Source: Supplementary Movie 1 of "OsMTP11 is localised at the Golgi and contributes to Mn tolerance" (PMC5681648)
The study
The authors characterise OsMTP11, a rice member of the Cation Diffusion Facilitator/Metal Tolerance Protein family, by expressing it in Arabidopsis, rice protoplasts, tobacco leaves and yeast. They test its role in manganese handling and where the protein sits in the cell.

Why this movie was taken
It is part of the localisation work. OsMTP11 with GFP fused to its C-terminus is driven by the 35S promoter and stably expressed in Arabidopsis (per the methods, in the mtp11-3 knockout background). Seedlings were grown for 7 days on half-strength MS, mounted in water and imaged live by confocal microscopy. Green is OsMTP11:GFP; there is no second marker. The movie is a single panel; the organ and cell type are not stated for it. The stated interval is 1.4 s, with 36 frames and no printed clock. Scale bar 10 µm. The lower part of the last frame is black, apparently an incomplete scan.

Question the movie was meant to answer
Where in the cells is the OsMTP11:GFP signal, and how does its distribution behave over time?

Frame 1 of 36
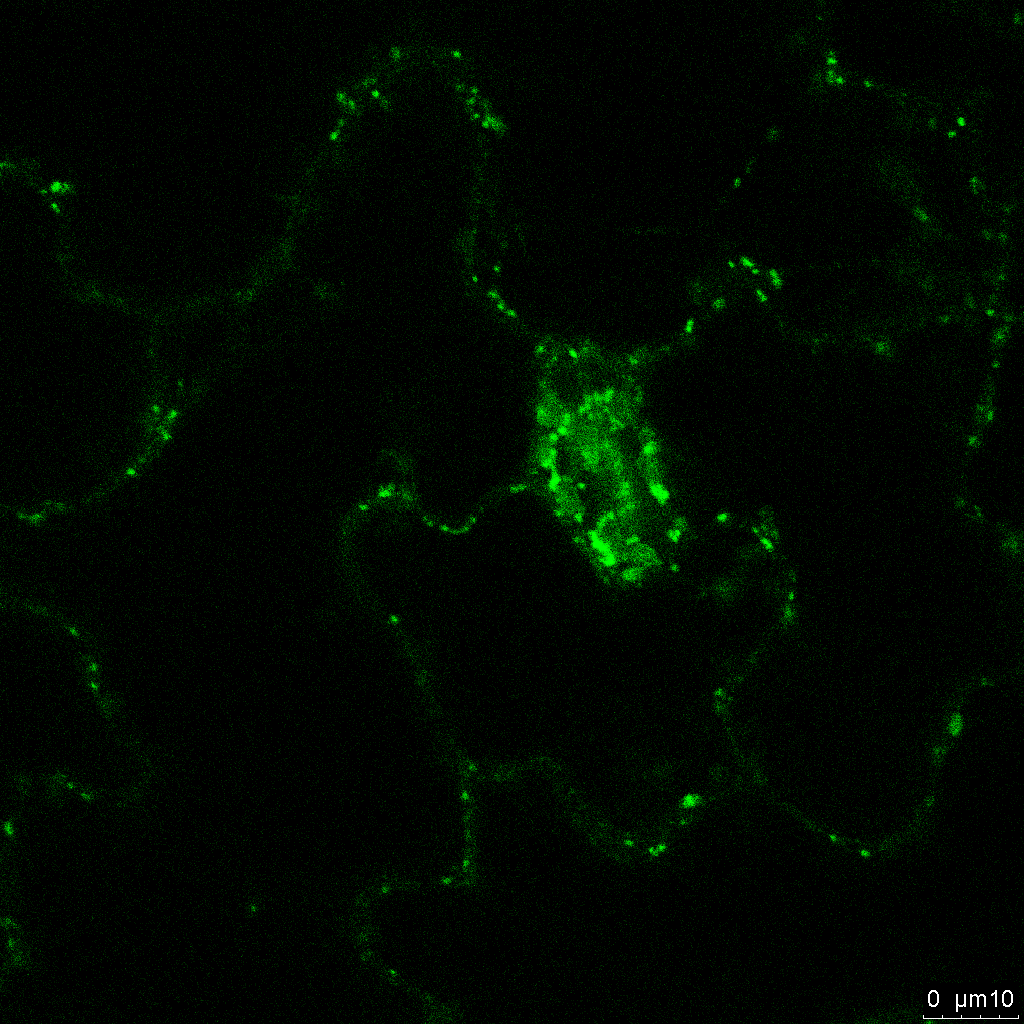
The jigsaw outlines identify this as epidermis, probably of a cotyledon or leaf: lobed pavement cells surround a compact unit about 25 µm long, most likely a stomatal guard-cell pair. A large vacuole fills each pavement cell and presses the cytoplasm into a thin layer along the wall, where the endomembrane system must lie.

MTP proteins of this family generally move metal out of the cytosol into a membrane compartment, typically in exchange for protons, so the compartment OsMTP11 occupies decides where manganese would go. In Arabidopsis, the related AtMTP11 has been placed in Golgi-like or prevacuolar compartments. The movie asks which compartment holds OsMTP11:GFP, and whether it moves as plant Golgi and post-Golgi bodies do along actin.

At this moment OsMTP11:GFP is concentrated in discrete bodies, roughly 0.5–1 µm across, scattered singly and in clusters through the cortical cytoplasm. Vacuole interiors are dark, and no continuous bright tonoplast or plasma-membrane line appears, although a faint haze follows the cell edges. The guard cells are brighter and more crowded, probably because their cytoplasm is denser, though wall or plastid autofluorescence could add to it. The size and spacing fit Golgi, trans-Golgi network or prevacuolar compartments, but without a second marker they cannot be told apart, and 35S overexpression could broaden the distribution. One frame cannot show movement.

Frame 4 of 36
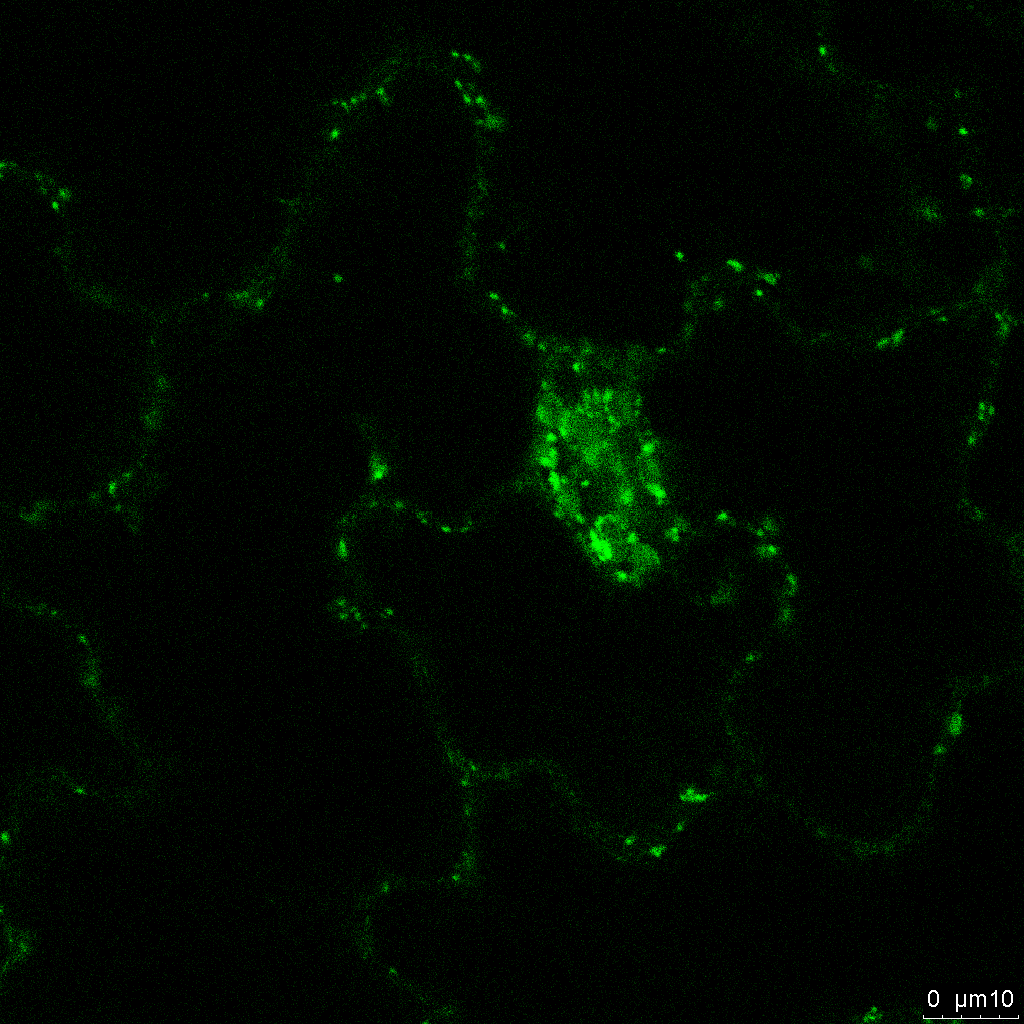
The pavement cells are carrying their OsMTP11:GFP bodies through the cytoplasm, rearranging many of them within about 4 s while the cell outlines stay fixed, so the whole sample has not drifted. A lobe of the cell below the guard cells pushes into a large flanking pavement cell. In the large cell, against the outside of that lobe, a cluster at the wall gives way to signal in a short spur pointing into the cell, probably the base of a transvacuolar strand. Farther along the lobe, a group of about five bodies appears within one 1.4 s interval, about 2–4 µm off the wall inside the large cell. Faint haze lay there a few seconds earlier, so the group probably rose into the focal plane, though it could have streamed in.

Other bodies, including one nearby on the same wall, barely move. Local stop-and-go behaviour argues against simple diffusion and fits myosin-driven transport on actin, as known for plant Golgi and post-Golgi bodies, though actin is not labelled and individual tracks are ambiguous at this frame rate.

The guard cells keep much of their pattern, suggesting slower transport there, or some static autofluorescence. The compartment's identity remains open.

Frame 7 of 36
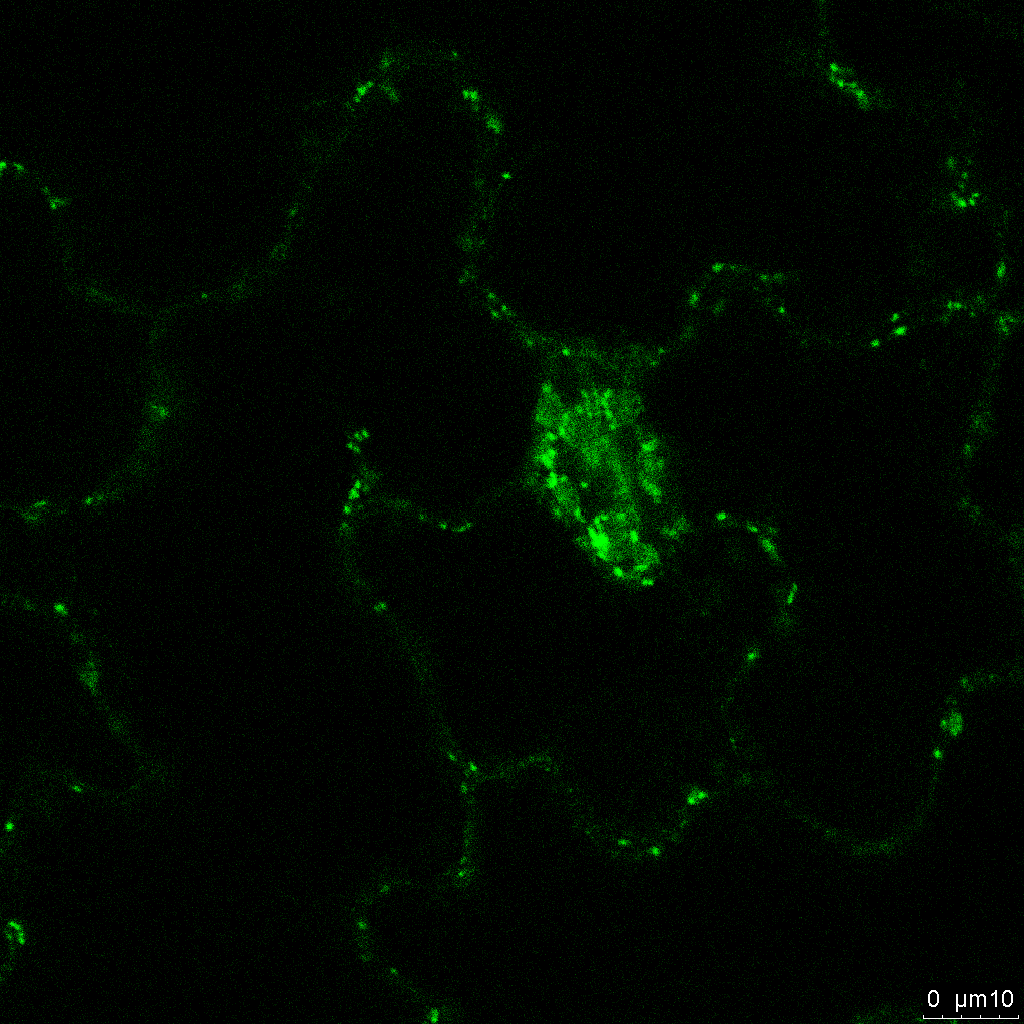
The pavement cells keep moving their OsMTP11:GFP bodies in groups along the same routes, beside others that stay put. In the large flanking cell, bodies in the spur line up toward the wall over about 4 s and end as a short file entering the cortical cytoplasm that covers the outside of the neighbour's lobe, while a fresh cluster of about five appears farther out along the spur. This strengthens the reading of a transvacuolar strand. If the file is the same bodies, they travelled roughly 1 µm/s, close to the mean measured for Golgi stacks in Nicotiana benthamiana leaf epidermis (1.1 µm/s; PMC4591342).

The five-body group beside the lobe is gone within 1.4 s, but a lone neighbour on the wall remains. The group probably left the focal plane or moved on, while the neighbour stayed parked in the cortex. In a neighbouring pavement cell, another file gathers along the cortex.

The guard cells keep most of their pattern, although bodies at one end rearrange, so their signal is not wholly static autofluorescence. OsMTP11:GFP stays punctate, with vacuoles still dark.

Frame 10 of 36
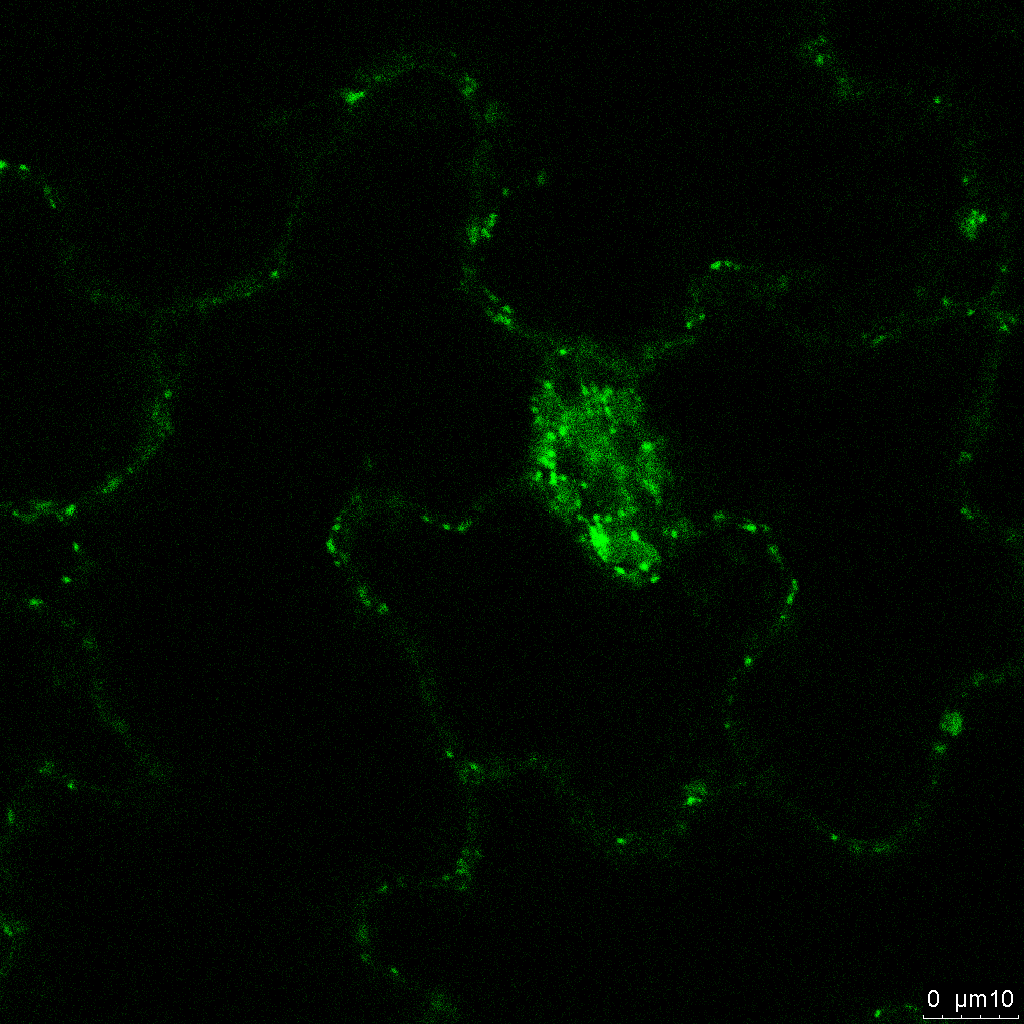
The large pavement cell flanking the guard cells appears to deliver OsMTP11:GFP bodies from the strand into its cortical layer. Over about 4 s the outer cluster disappears and the spur almost empties, while bodies pass along the outside of the neighbour's lobe and spread along its flank. If these are the bodies filed at the strand base earlier, they covered at least 5 µm, again about 1 µm/s. Others arrive beside a body that has barely moved, so transport and parking occur within the same thin layer, probably through local differences in attachment to actin or to other membranes.

Elsewhere in this cell, bodies appear between two facing walls, in line with a thread of signal that joined those walls about 3 s earlier, so it probably has a second transvacuolar strand. Other cells also gather and disperse bodies: one group assembles on the wall above the guard cells, while a file in a distant cell breaks up.

Some bodies stay put, including an evenly filled oval about 2–3 µm long on a far wall, which could be a plastid or crowded bodies. Smaller bodies have come to rest against its side.

The guard cells again change little. The vacuoles stay dark, giving no sign of tonoplast labelling.

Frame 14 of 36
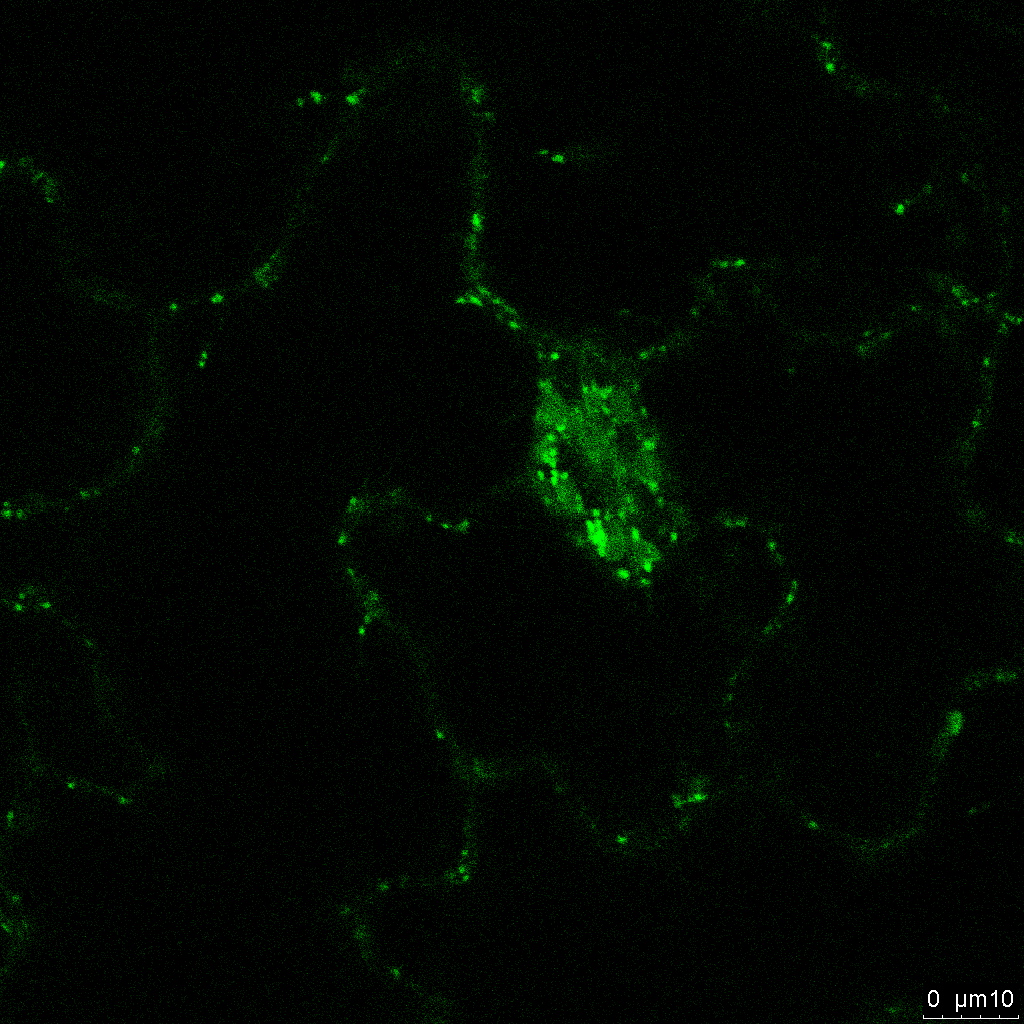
The pavement cells now show OsMTP11:GFP bodies on several paths across their vacuoles, so the streaming cytoplasm probably uses several transvacuolar strands. In the large flanking cell, a thin continuous thread joins two stretches of wall early in these 5.6 s, with a body on it, and a pair occupies the same oblique path at the end. This cell also shows a short spur at the bend near the guard cells and another body leaving the outside of the lobe's flank. Two neighbouring cells show short files reaching inward, though the strands are unlabelled and some bodies may be rising into focus.

The group on the wall above the guard cells disperses within about 3 s. The new spur lies about 7 µm farther along but points into the cell across the wall, so it is probably a different population.

A few bodies remain parked nearby, and the guard cells largely keep their pattern. The smaller bodies resting against the filled oval briefly give it a double outline, then leave along the wall within about 3 s, while the oval itself keeps its place and shape. It is therefore probably a separate, stationary object, perhaps a plastid. OsMTP11 remains punctate, but movement alone cannot separate Golgi from post-Golgi compartments.

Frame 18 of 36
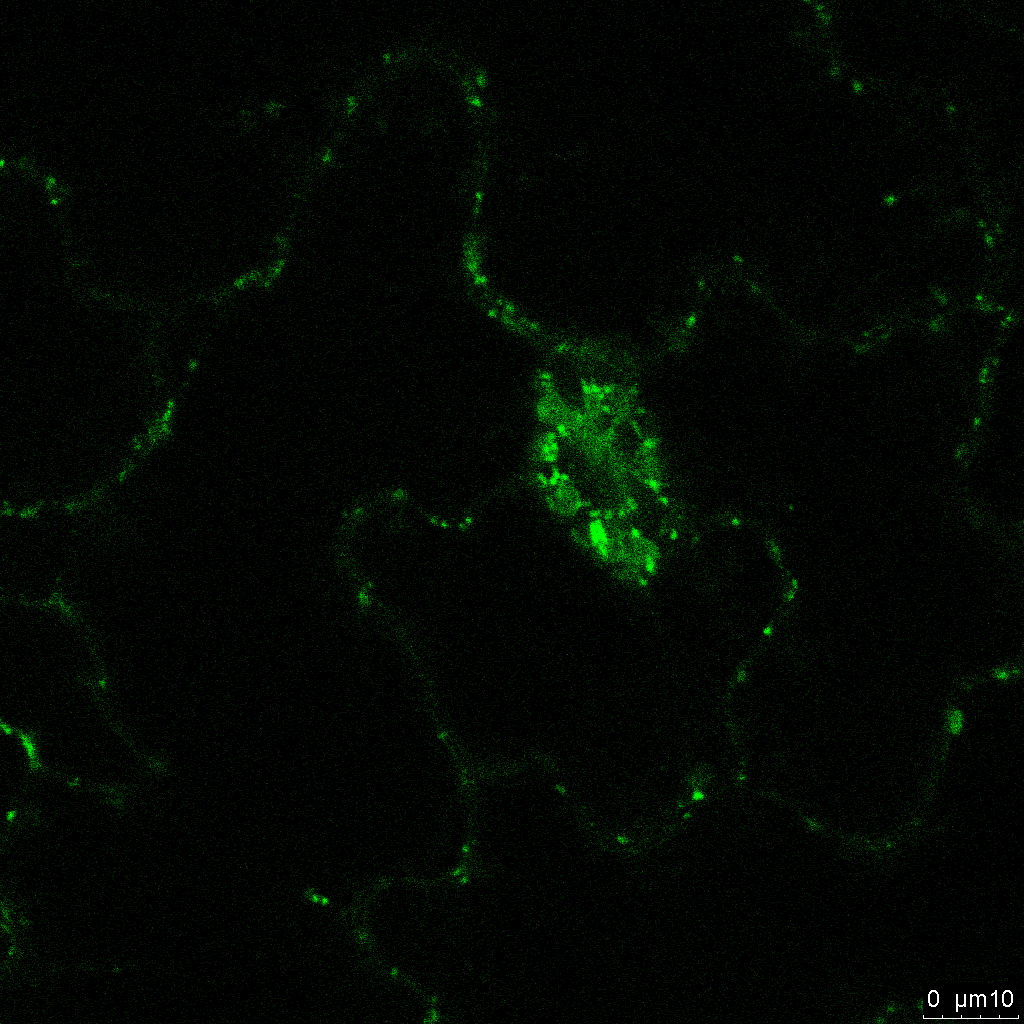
The large pavement cell beside the guard cells is carrying OsMTP11:GFP bodies across a corner of its vacuole, along the same oblique path as the earlier thread, almost certainly a transvacuolar strand. Over 5.6 s, bodies repeatedly appear on it between two stretches of wall, and a file gathers where it meets the far wall. Matching nearest bodies gives roughly 3–5 µm/s. That is above the mean of 1.1 µm/s measured for Golgi in N. benthamiana and close to the 4 µm/s maximum cited for Arabidopsis streaming (PMC4591342), but these matches are uncertain at 1.4 s intervals.

The spur at the bend near the guard cells vanishes within one interval, leaving a cluster on the wall that then spreads toward the guard cells. Those bodies may simply have bulged off the cortex briefly, so a strand there is less certain.

In another pavement cell, a dense stream of bodies crosses the cell interior and runs into a corner of its wall, probably along another strand. The large cell also shows a pair off a distant stretch of its wall. Parked bodies, the filled oval and most guard-cell signal persist, so fast transport remains selective rather than bulk drift.

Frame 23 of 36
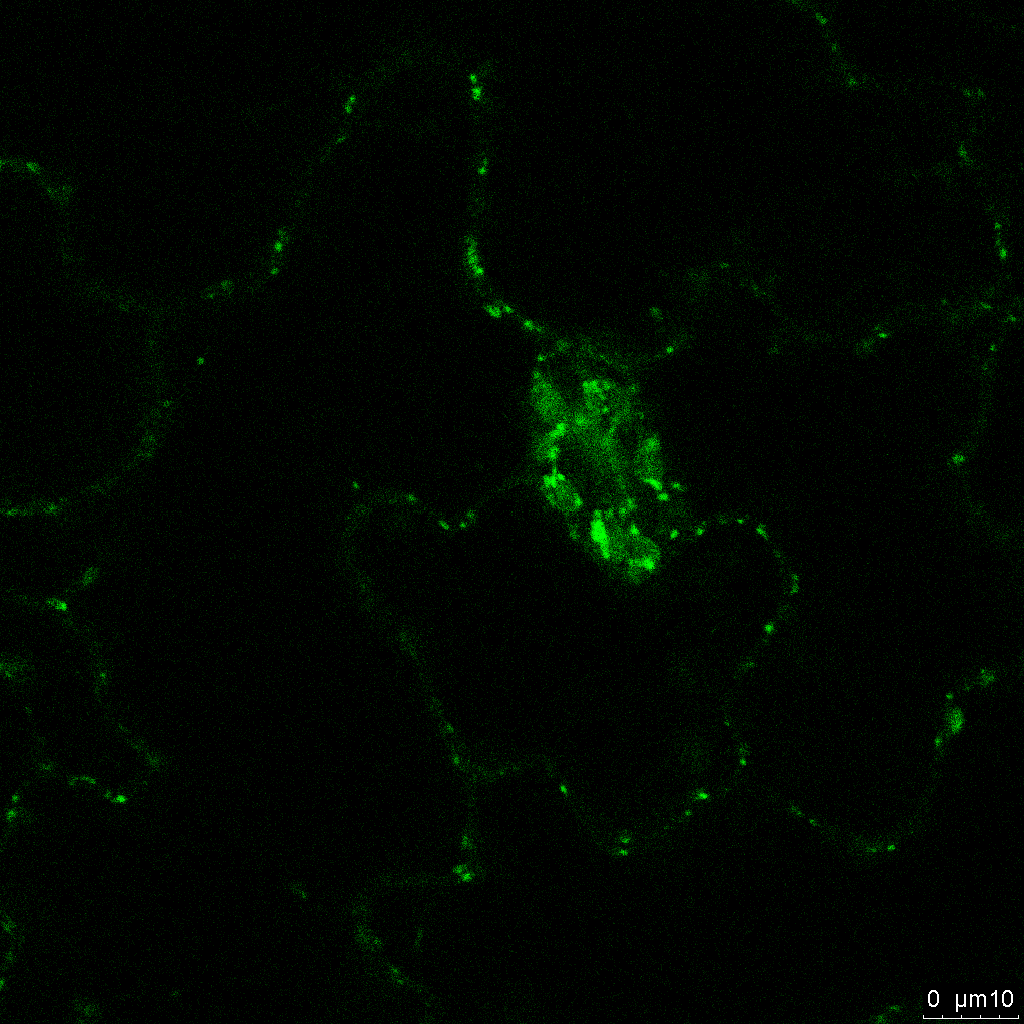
The pavement cells are feeding OsMTP11:GFP bodies from their strands into the cortex, where fast traffic slows. In one cell, the dense stream crossing the interior breaks up within about 3 s as it reaches the wall corner. Bodies then string out along the adjoining wall at very roughly 1–2 µm/s and slow near others already parked there. In the large flanking cell, the file gathered at the end of the oblique strand slides on along the wall at about 2 µm/s before thinning out. Both stretches show the same sequence, a quick crossing followed by slower cortical movement, as expected if actin is organised differently in strands and cortex, though actin is unlabelled.

Elsewhere in the large cell, a body appears between two facing walls, then signal close by extends to one wall, where a bright cluster forms. Bodies lay on this route earlier, which favours delivery along a lasting strand over bodies merely rising into focus.

Bodies stay beaded along the lobe wall beside the guard cells. The group above the guard cells, several isolated parked bodies, the filled oval and much of the guard-cell pattern persist. OsMTP11 remains punctate with no clear tonoplast outline, but its compartment is still unresolved.

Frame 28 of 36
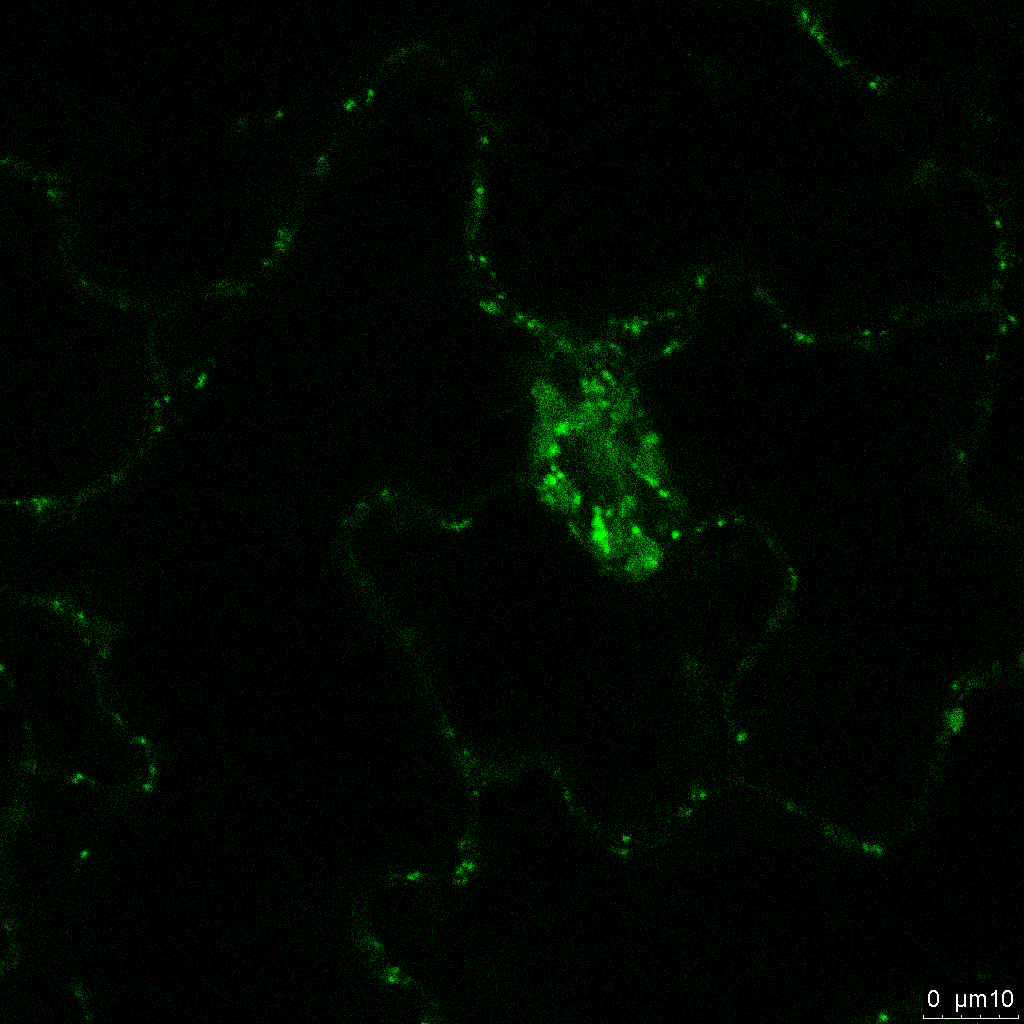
The pavement cell above the guard cells gathers OsMTP11:GFP bodies and then spreads them out again within about 6 s. A patch of cytoplasm a few micrometres off the wall, beside one guard-cell end, is nearly empty at first; a body arrives, a crowded, briefly loop-like cluster builds over about 3 s, and by the last frame it has loosened into a string. This is probably a pause and release of myosin-driven traffic, although bodies could also enter from other depths.

At the other side of the same guard-cell end, the long-lasting group at the wall bend thins into separate bodies and a short file now stretches from it toward the guard cells, so even prolonged parking is reversible. Meanwhile, in the lobed cell below the guard cells, a pair on the far wall barely moves and bodies along the lobe become sparser.

In the large flanking cell, signal stays on the oblique path off the wall for about 4 s, again favouring a transvacuolar strand. The guard cells and filled oval largely keep their patterns. The vacuoles remain dark, so the evidence still favours mobile small compartments over tonoplast, without identifying which.

